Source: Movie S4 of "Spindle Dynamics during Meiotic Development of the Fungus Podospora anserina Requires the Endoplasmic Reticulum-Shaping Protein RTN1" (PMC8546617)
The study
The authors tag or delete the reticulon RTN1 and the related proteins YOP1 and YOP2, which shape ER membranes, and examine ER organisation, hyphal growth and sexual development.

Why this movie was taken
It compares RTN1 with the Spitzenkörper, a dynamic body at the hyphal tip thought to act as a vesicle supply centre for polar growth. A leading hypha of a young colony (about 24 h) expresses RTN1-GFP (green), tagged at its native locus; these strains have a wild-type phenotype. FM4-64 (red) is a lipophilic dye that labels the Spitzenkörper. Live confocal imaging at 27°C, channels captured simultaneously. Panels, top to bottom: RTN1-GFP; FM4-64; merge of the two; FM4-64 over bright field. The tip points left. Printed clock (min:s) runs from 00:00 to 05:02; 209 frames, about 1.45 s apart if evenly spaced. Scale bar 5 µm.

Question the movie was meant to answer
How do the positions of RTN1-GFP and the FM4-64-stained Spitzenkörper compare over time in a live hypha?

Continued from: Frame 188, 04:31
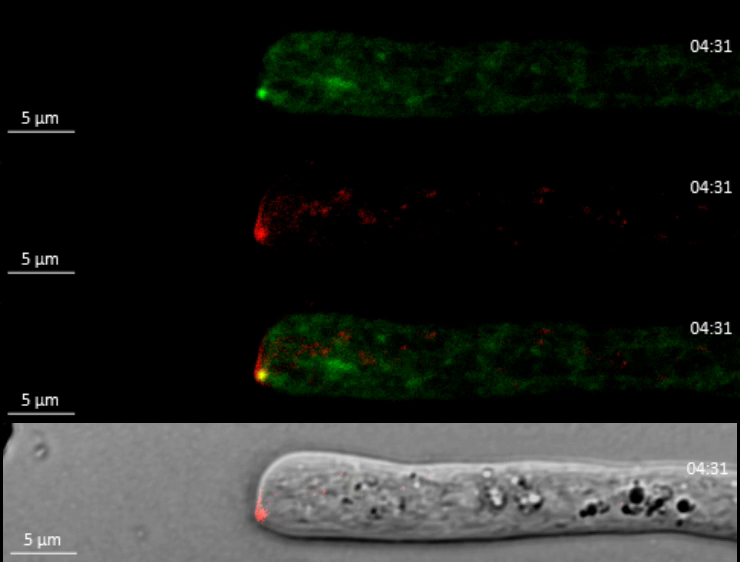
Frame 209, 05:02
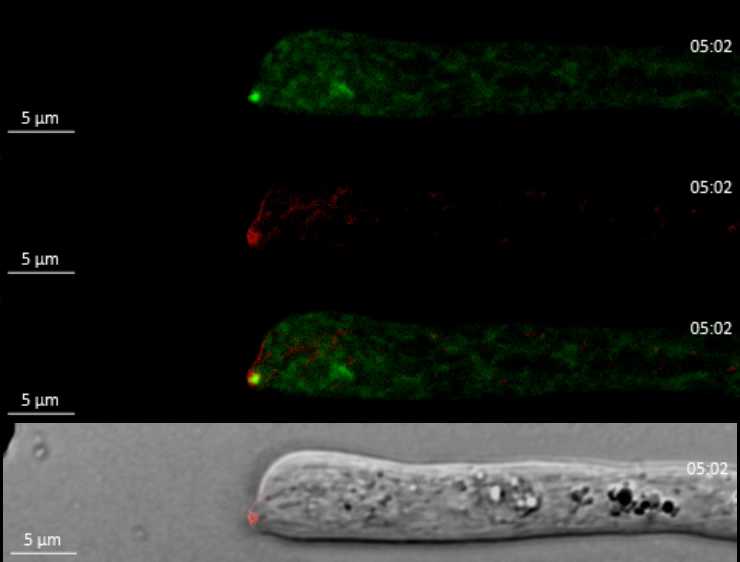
The hypha continues its growth from the off-axis site, pushing a small beak out of one flank while the old dome hardly advances or widens any further. The Spitzenkörper moves forward steadily by about 0.5–0.6 µm in 31 s, roughly 1 µm/min, and 0.3 µm farther toward that flank. The general swelling thus ends as growth becomes focused again. This strengthens the idea that the Spitzenkörper's position directs expansion, although the movie alone does not prove that it causes the turn.

The RTN1 spot travels with it. FM4-64 rounds up from a crescent-like patch into a compact body, with RTN1 in its inner part and dye-labelled membrane in front, restoring the arrangement seen at the start. Across growth, stall and reorientation, RTN1 thus tracked the Spitzenkörper, although neither binding nor the identity of its membrane is resolved.

The subapical RTN1 patch changes from a strand to a compact, then looser cluster without following the tip. Farther back, dark organelles advance about 0.6–1.2 µm past nearly stationary vacuole-like bodies, so selective transport is more likely than uniform flow.

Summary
A *Podospora* hypha extends by delivering vesicles through the Spitzenkörper to the apical membrane, while a changeable ER network lies behind it. From 00:00 to about 00:58 the tip advanced about 1.6 µm, slowing from roughly 2.5 to 1 µm/min, with a compact FM4-64 body at the apex and an RTN1 spot over its inner part. As it slowed, forward movement of the subapical cytoplasm ended, and RTN1 and FM4-64 membranes slid rearward at about 1–3 µm/min until about 02:30. The apex hardly advanced from about 01:34 to 03:37. During this stall the FM4-64 body thinned and spread along the dome (02:04–02:28), shifted to one flank (02:46–03:00), then weakened and rebuilt. RTN1 dimmed and fragmented but kept mostly to the same region. Meanwhile the dome swelled, from about 4.7 to 5.5 µm wide 2 µm behind the apex, so expansion became diffuse rather than ceasing. Forward cytoplasmic movement returned after about 03:10. By 03:50–04:04 both signals were compact again, and growth became focused off-axis, pushing out a small beak about 2 µm to the side of the original tip axis as swelling ended.

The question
The movie answers this clearly at the level of position. A distinct pool of RTN1 stays with the Spitzenkörper for nearly the whole movie, usually over its inner part with FM4-64-labelled membrane in front (00:00, 00:42, 01:34, 05:02). The strongest test is the stall and turn: both signals shift to the same flank without tip advance (02:46–03:00), weaken, sharpen together (03:50–04:04) and advance together into the beak (04:31–05:02). The match is not perfect: FM4-64 reached the flank several seconds before RTN1, and RTN1 had no sharp spot for much of 03:08–03:37. Most RTN1 lies elsewhere, in the subapical ER. The movie does not show binding, which membrane carries the apical RTN1, or whether RTN1 is needed there, and it follows one hypha. In the paper's Movie S3, a hypha imaged for RTN1-GFP without FM4-64 kept its apical RTN1 spot while growing about 15 µm in the same time. The stall is therefore not inevitable; whether dye, laser or chance caused it is unknown.

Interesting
1. The Spitzenkörper moved off-axis about a minute before asymmetric growth was clear (02:46 versus about 03:46–04:04). It may select the new growth site, turning diffuse swelling back into focused growth. The order is clear, causation is not. Displacing it with optical tweezers, or imaging polarity markers and actin through many turns, could test this.

2. Subapical membranes slid rearward as growth slowed, before the Spitzenkörper thinned, and subapical RTN1 became more concentrated into one mass during the stall, then loosened as growth resumed. In *Neurospora*, cytoplasm contracts from the apex before the Spitzenkörper disappears and new ones form in apical branching [PMC6613077], so one programme may underlie both. I am moderately confident of the movement, less of its meaning. Compact RTN1 patches also occur in the steadily growing hypha of Movie S3, though without such a rise in concentration; bleaching and focus could contribute. A luminal ER marker with actin and microtubules, across spontaneous and induced pauses, would show what moves and what pulls it.

3. RTN1 occupied the inner part of the FM4-64 body and regained that place after reassembly. This suggests a layered apical complex, perhaps with ER tubules or RTN1-bearing vesicles inside. The pattern is fairly sure, its identity is not. Super-resolution or correlative electron microscopy, with ER and vesicle markers, could distinguish these.

